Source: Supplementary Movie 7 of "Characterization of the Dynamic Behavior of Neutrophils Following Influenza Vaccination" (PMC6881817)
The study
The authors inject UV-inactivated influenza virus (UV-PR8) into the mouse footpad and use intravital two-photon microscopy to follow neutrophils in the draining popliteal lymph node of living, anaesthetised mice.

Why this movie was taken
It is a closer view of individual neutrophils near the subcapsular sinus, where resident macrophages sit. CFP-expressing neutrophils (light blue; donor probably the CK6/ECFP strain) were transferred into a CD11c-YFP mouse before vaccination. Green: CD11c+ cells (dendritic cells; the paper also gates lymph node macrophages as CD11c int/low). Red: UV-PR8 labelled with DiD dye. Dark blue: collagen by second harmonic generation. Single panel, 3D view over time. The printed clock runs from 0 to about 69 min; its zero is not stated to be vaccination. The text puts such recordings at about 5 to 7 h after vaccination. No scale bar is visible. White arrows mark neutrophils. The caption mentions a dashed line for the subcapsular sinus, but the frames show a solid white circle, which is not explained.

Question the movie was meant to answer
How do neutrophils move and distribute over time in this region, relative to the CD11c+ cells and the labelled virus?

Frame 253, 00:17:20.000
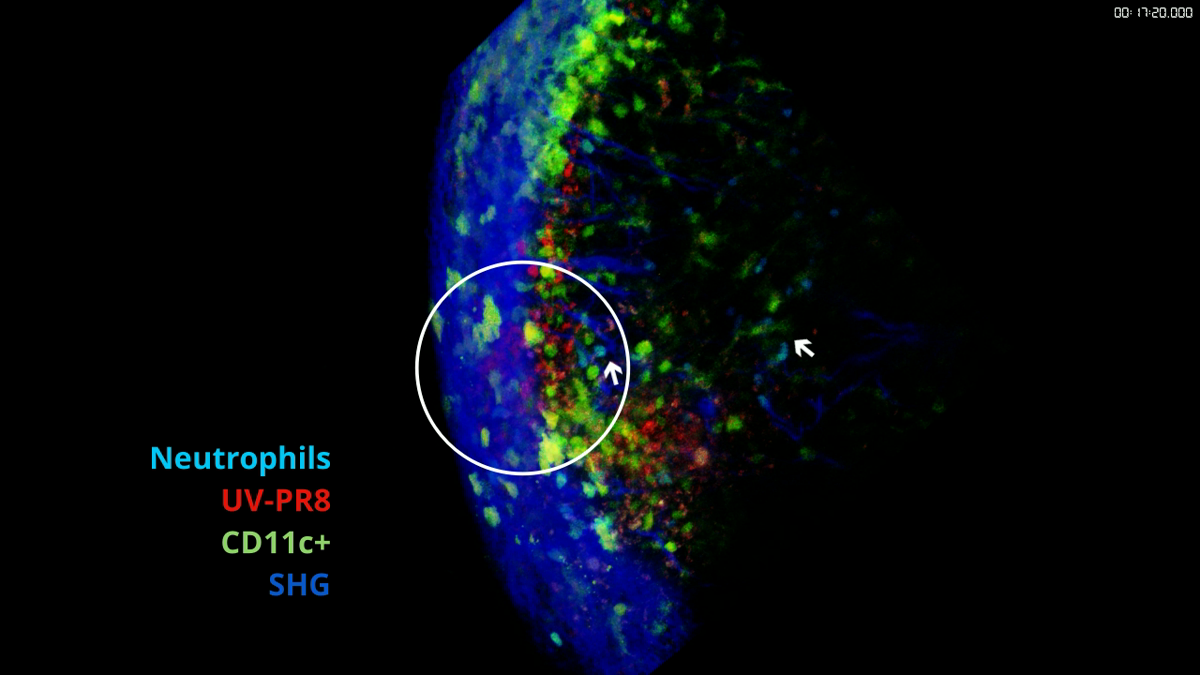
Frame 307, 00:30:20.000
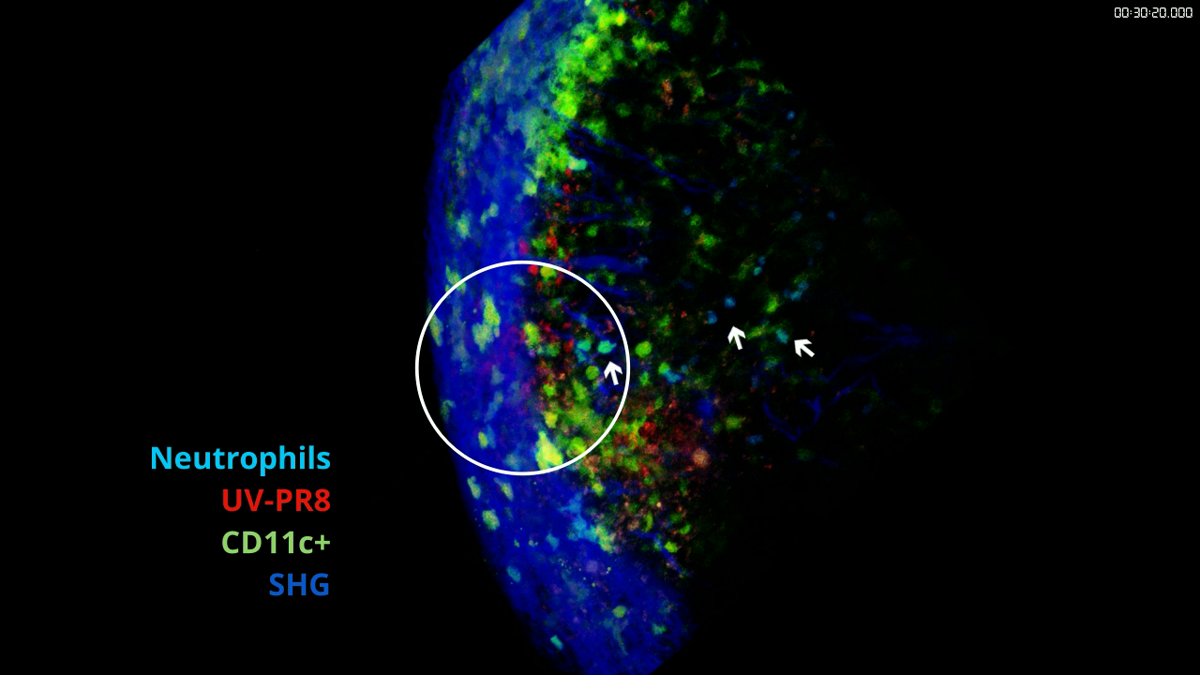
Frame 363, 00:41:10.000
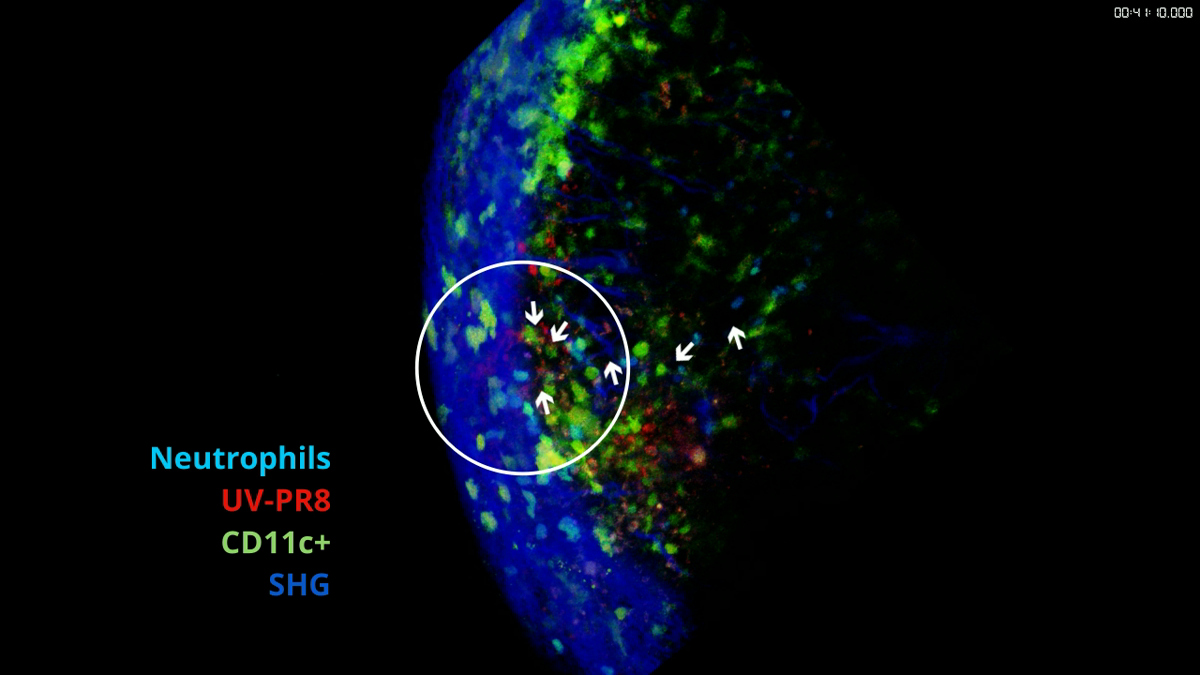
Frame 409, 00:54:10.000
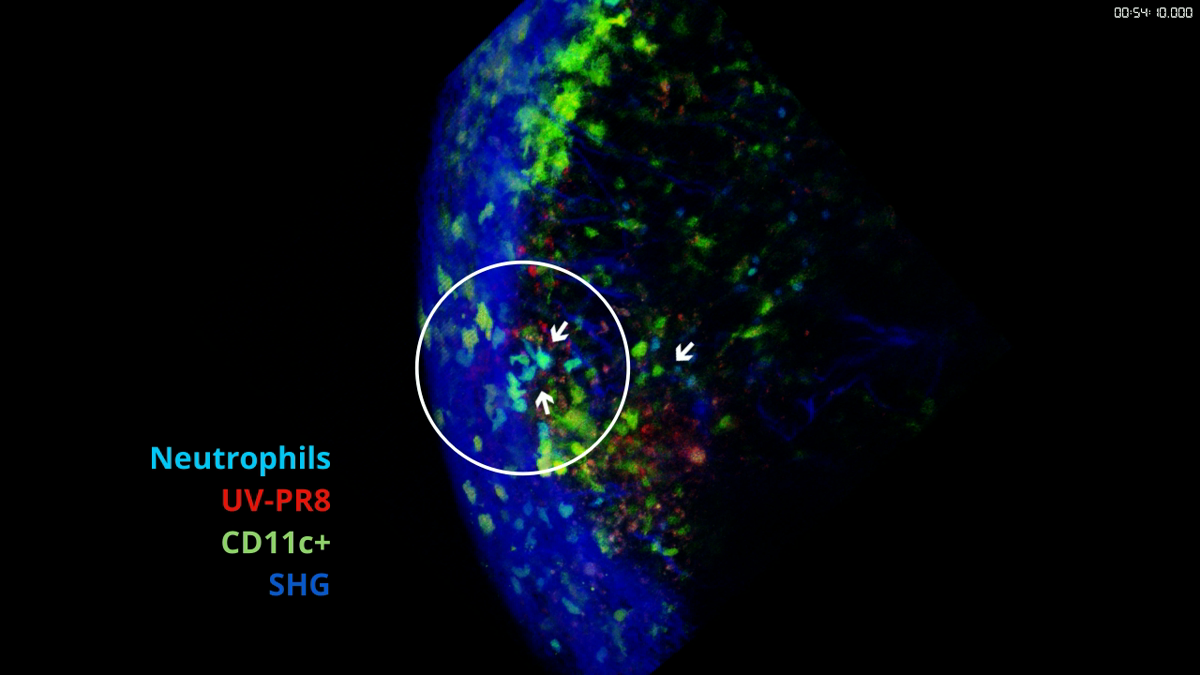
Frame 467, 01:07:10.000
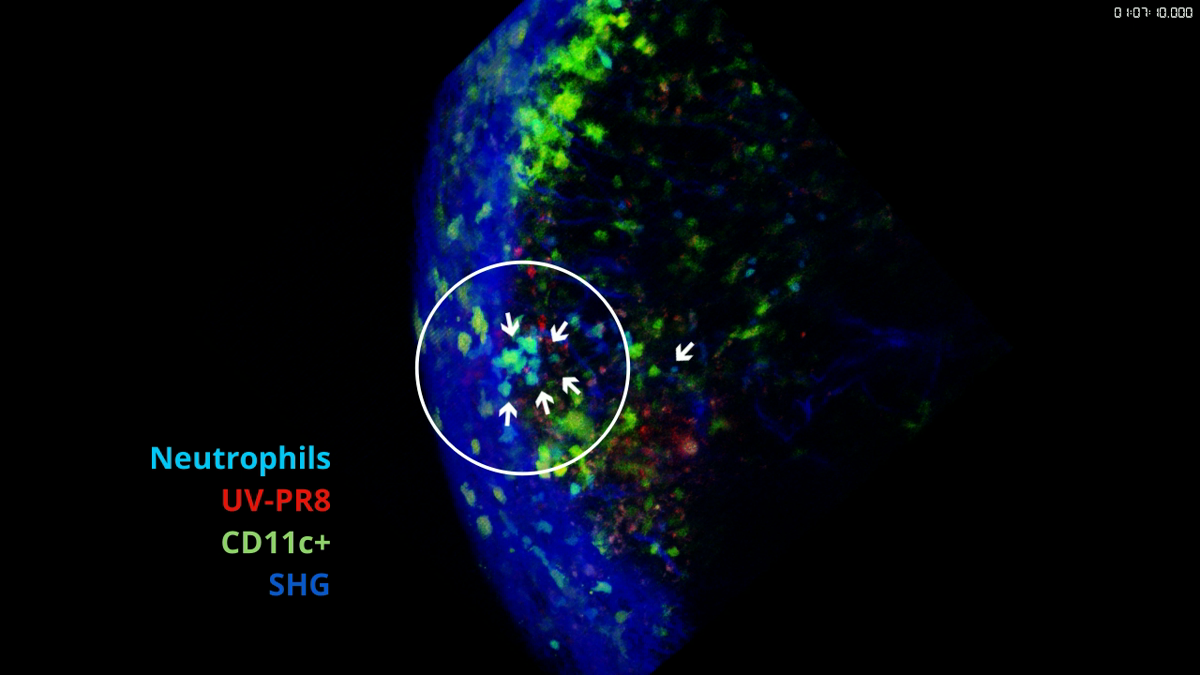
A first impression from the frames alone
A rounded CD11c+ cell shrinks at the swarm site before the swarm forms. Frames: this cell keeps its outline until about 22 min. It is slightly smaller and dimmer at 30 min, has lost about a third or more of its area by 43 min, and is nearly gone by about 61 min. A similar rounded cell in the parenchyma at the circle's edge is unchanged. The first neutrophil emerges beside it at about 32 min, so shrinkage starts before clustering. Known: influenza vaccination causes lymph node macrophage necrosis (PMC6413714), and necrotic cells can trigger neutrophil swarms. Inference: a dying antigen holder could be the trigger. Retraction, displacement by neutrophils, or tilt beneath the capsule could look the same.

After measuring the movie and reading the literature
One cell fades before a neutrophil swarm forms
In one vaccinated mouse lymph node, one virus-rich immune cell starts to fade a few minutes before the first neutrophil arrives beside it and about 20 minutes before a swarm covers the spot, but similar cells away from the swarm fade too, so the movie does not show that this cell set the swarm off.

What would prove the claim cannot be tested here: there is no death dye, no macrophage label, no raw stack and no experiment blocking death. The one specificity test that could be run came out against the claim. Everything below rests on one cell, one swarm, one movie.

What is seen. A bright, rounded CD11c+ cell on the virus-bearing margin keeps its area until about 22 min, has lost a quarter by 30 min, two thirds by 43 min, and is gone by about 52-61 min. Bright neutrophil signal first appears near it at 30-32 min, leaves by 41 min and does not stay close until about 48 min. A faint bluish shape is there at 28 min, so its lead over the first neutrophil is only 4-8 min; its lead over the swarm is about 20 min. The first reader's sequence is confirmed.

Is the cell really lost? Green does not bleach generally (2 parenchymal cells steady), and collagen signal just left of the cell is steady to about 41 min. Above the circle, collagen stays matched while the green pattern changes. Against this, the capsule band narrows by about 10%, a fibre above the cell dims by half, and collagen to its right matches less well with time. Loss from the imaged volume is weakened, not excluded. Red signal falls everywhere and cannot be interpreted.

Is the cell special? Probably not. Another yellow margin cell, outside the swarm, fades on nearly the same schedule with no neutrophil within 20 px while it fades. Of the margin blobs, 2 of 4 near the swarm and 3 of 7 farther away lost more than half their brightness. One of three parenchymal cells I followed also fades. Choosing the cell nearest the swarm makes ordinary loss look causal; a pioneer neutrophil could equally have seeded it.

My reading: gradual loss, probably death, of some CD11c+ cells along this margin, with a swarm later forming at one part of it. Death is inferred; the trigger role is untested. Other movies lack this label.

The authors already caption this clip as swarm formation associated with dying macrophages and speculate that such death helps start swarms. Fig 6I shows the field without marking this cell. Macrophage necrosis after influenza vaccination, independent of neutrophils, is reviewed in PMC6413714. New here is only the timing in one cell, plus evidence that similar cells fade elsewhere.

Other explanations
1. Drift or tilt carrying margin cells out of the stack, about 25%. For: leftward drift of about 8-20 px; capsule band narrows about 10% above the circle (440-554 to 418-520); capsule blobs 0 of 5 and margin blobs 5 of 11 fade; a fibre above the target dims by half, though part coincides with the blue display step; only translation was corrected. Against: collagen beside the target is steady to about 41 min; red specks next to it persist. Not excluded.
2. The living cell crawls, retracts or moves deeper, about 15%. For: a green tail at 30 min, ragged outline. Against: its centroid stays with the tissue drift and no equal body appears beside it.
3. Neutrophils cover or displace it, about 5% as cause of the early loss. Against: a quarter is lost by 30 min with almost no cyan within 35 px. After about 55 min cover does dominate the picture.
4. Bleaching or display change, under 5% for green. Red falls across the field (upper parenchyma 38 to 15) and cannot be read as virus release. Blue background steps down at 17.3 min and up near 54 min.

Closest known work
Nearest: PMC6881817 (source, opened): same movie, same idea in caption and as speculation in Discussion. Left as new: only the order of events for one cell (fade, then first neutrophil, then swarm), and the parallel fading of cells away from the swarm, which weakens the trigger reading.
PMC6413714 (review, opened, passages): influenza vaccination causes subcapsular and medullary macrophage necrosis at 12 h, independent of neutrophil recruitment (citing Chatziandreou 2017, not opened). Same stimulus class and death; nothing on one cell and one swarm.
PMC6262026 (opened, passages): an adjuvant depletes CD169+ subcapsular macrophages, with intravital dye imaging; neutrophils enter from 4 h; cites Sagoo 2016 (not opened). Different stimulus, no swarm timing.
PMC9038224 (review, opened, passages): death of a few cells can draw neutrophils; general principle.
PMC8298094 (abstract only): zebrafish swarms develop around a pioneer neutrophil.
PMC3365896 (abstract only): subcapsular macrophage fragmentation.
PMC2569002 (Chtanova 2008): could not be opened.

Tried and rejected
A check measurement (bug). A link between fading and swarm distance or red content: none. Red loss as antigen release: red falls field-wide. CD169 loss in Movie 6 as a repeat: also falls where there is no swarm. Second playback as a replicate. 'Reference cell unchanged' as a general control: 1 of 3 parenchymal cells does fade. Neutrophil contact as sufficient for fading: neutrophils pass within 20 px of (646,347) without loss. First automatic count of 46 blobs contained merged tracks; replaced by 41.

